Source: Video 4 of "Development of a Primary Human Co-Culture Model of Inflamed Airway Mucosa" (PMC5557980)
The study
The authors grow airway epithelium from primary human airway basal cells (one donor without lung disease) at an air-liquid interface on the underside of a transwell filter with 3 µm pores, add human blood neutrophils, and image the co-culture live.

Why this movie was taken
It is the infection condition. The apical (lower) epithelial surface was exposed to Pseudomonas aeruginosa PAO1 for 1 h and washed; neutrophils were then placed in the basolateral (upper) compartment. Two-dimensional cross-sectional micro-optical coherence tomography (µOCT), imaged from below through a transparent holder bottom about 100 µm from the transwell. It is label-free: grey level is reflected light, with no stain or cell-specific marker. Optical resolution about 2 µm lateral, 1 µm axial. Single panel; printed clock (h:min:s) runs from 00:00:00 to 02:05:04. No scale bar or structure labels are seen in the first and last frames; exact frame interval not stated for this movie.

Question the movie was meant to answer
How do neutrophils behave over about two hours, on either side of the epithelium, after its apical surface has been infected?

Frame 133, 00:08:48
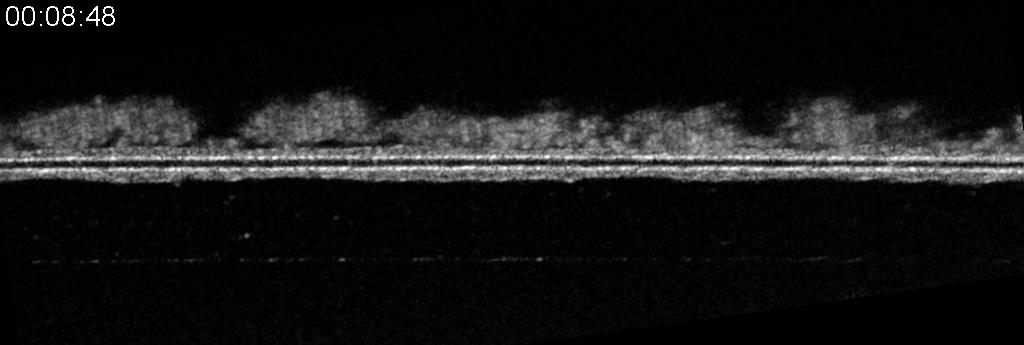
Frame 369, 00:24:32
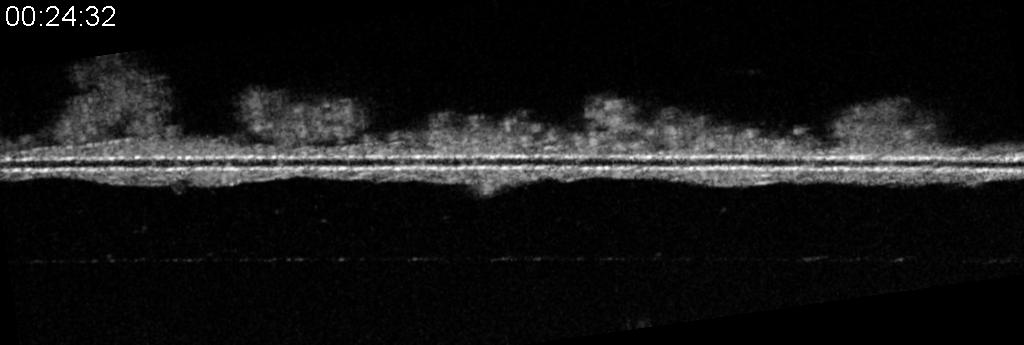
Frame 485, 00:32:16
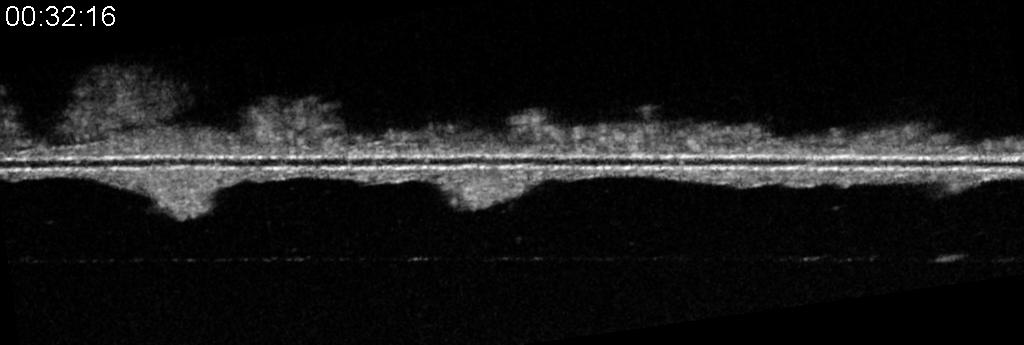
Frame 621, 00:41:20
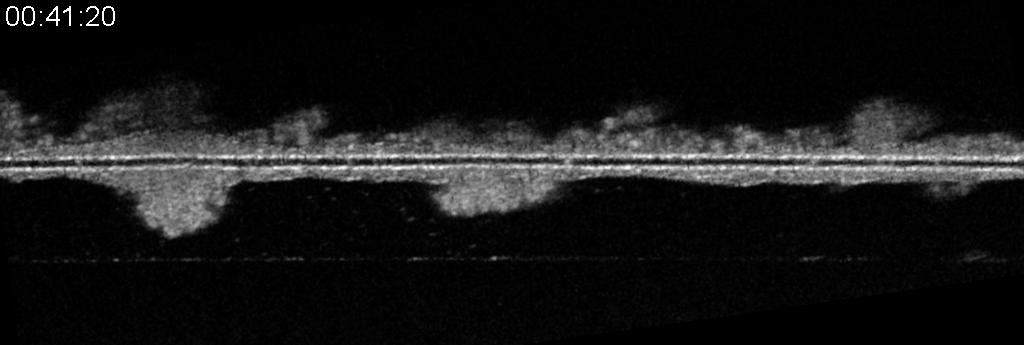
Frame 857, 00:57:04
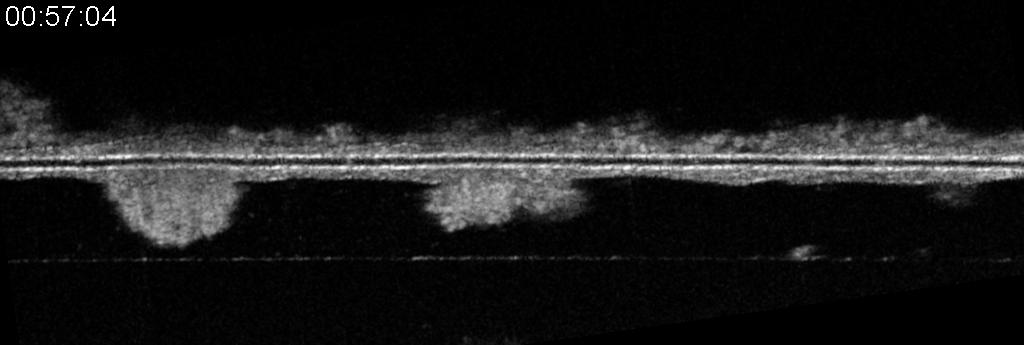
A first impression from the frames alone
A dense, smooth lens of material forms on the filter opposite the left bulge, distinct from the grainy mound above it. Seen: from about 21 minutes a compact, fine-textured lens thickens on the filter, partly divided from the mound by a thin dark line. By 28 to 32 minutes it roughly mirrors the apical bulge across the filter, and it then thins while the apical dome fills. Inference: this may be a staging layer of tightly packed neutrophils, flattened and committed to the pores, with the mound above as a looser reserve. That would make the pores or epithelium rate-limiting and suggests a change in packing before crossing. Lifted matrix coating or an altered scattering background could look similar.

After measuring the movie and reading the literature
Moving cells lift a film before one breach
At one of the four breach sites seen in two movies, material that behaves like packed moving white blood cells filled a thin layer already lying on the filter and lifted its surface several minutes before the airway lining on the other side swelled; the other sites do not clearly repeat it.

First, the limits. Nothing is labelled, so the lens cannot be proved to be neutrophils, and the sequence below is clear at only one of four sustained bulges in the two 2D migration movies.

At that site the lens is real. A thin layer with a bright upper line lies on the filter before any lens appears. The lens grows beneath this line and lifts it, with the grainy mound resting on top. Its height rises from about 12 to 29 pixels by 32 minutes.

It mostly leads. The upper surface rises before the apical surface in six of eight scored columns, by 3-9 minutes, and trails by 1-2 minutes in two. Layer speckle changes before the epithelium's in five of five bins, while the filter line stays correlated, so drift is not the cause. Lens texture resembles the neutrophil dome that later hangs on the apical side. The simplest reading is neutrophils packing beneath a film. The authors report stray basal cells and a Matrigel coat on this face, so the film may be peculiar to this culture.

Other evidence stops this becoming a rule. At the second bulge of the same movie the two layers change together, and column 840 swells apically first. In Video 2 the left bulge forms apical-first, and the right one is lens-first by height but epithelium-first by motion. A film there fills over a void with no bulge below. The layer also becomes mobile in five of eight Video 4 bins without a sustained bulge. Video 5 shows a large smooth lens from the first volume to the last, by eye, which could be a pre-existing patch. So the lens is neither necessary nor sufficient for a bulge, and the first reader's refutation test is partly met.

The late thinning is partial, to about 20 pixels. Some of the dimming is shadow, since the filter line under the dome dims while uncovered filter does not. Whether lens material fills the dome is untested, and 'pores are rate-limiting' is unsupported.

The source paper reports basolateral clumping before breach; its passages and figures do not describe the lens. Two related papers did not in the passages read. What is left as new is lifting of a pre-existing basolateral layer before one breach. A useful test: labelled neutrophils with keratin-5 and laminin stains at 20 minutes, at many sites, on inserts with and without stray basal cells.

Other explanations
(a) Packed neutrophils on the filter with no film (first reader): about 17%. For: smooth, precedes the bulge. Against: the bright line exists first and is continuous with the layer to the left, by eye. (b) Fluid-driven lifting or swelling of matrix or basal cells: about 12%. For: both are there; Video 2 shows a void under a film; Video 5's lens is present from the first volume, which suits a pre-existing thick patch. Against: here it is bright and its speckle changes like the neutrophil dome. (c) Optical effect: about 7%. For: reduced speckle contrast alone lowers correlation, lens correlation is low but flat with lag (0.26 to 0.19), and the filter line also drops somewhat. Against: the lens forms while the dome region is still dark (4-5 grey at 22-26 min) and the filter line stays correlated. Optics explain part of the LATER dimming. (d) Bending of the filter: about 4%. Against: the filter lines move only a few pixels, and heights are measured from the filter.

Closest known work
Nearest paper opened: PMC5557980 (the source): basolateral clumping before breach, plus stray basal cells on that face. Left as new: entry beneath the layer and its lifting before the epithelium swells, at one site. PMC5377939 (passages opened): same µOCT assay, T84 and fMLP; groups cross at discrete sites; no basolateral lens in passages read. PMC7406857 (passages opened): inverted nasal epithelium, 3 µm pores, collagen/Matrigel on the upper face, RSV; basolateral neutrophil sediment at 4 h, clusters; no lens in passages read. PMC2365620 (abstract only): neutrophils between endothelium and its basement membrane before passing it, in vessels. PMC6581915 (abstract only): immune cells breach basement membrane, partly through weak spots. Searches match titles and abstracts only, so movies or supplements elsewhere may show it.

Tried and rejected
Two edge trackers followed the film at x=90-130 but locked onto inner layers at 150-200, so the summed lens area from a check is an underestimate and is no longer used as evidence; centre heights come from a half-core edge, ignoring its mound-contaminated readings at 140-155 before 40 min. Column 410 was lost by the tracker. Decorrelation as a marker of future bulges was rejected: in Video 4 all 6 bulge bins but also 5 of 8 non-bulge bins fall by 29 min; in Video 2 the layer falls in 1 of 3 bulge bins and 3 of 5 others by 26 min (printed output cut off after that). Brightness loss as thinning was rejected because the filter line dims too. Volume transfer from lens to dome cannot be tested in a cross-section. Speed of the moving cells cannot be measured from 16 s samples.

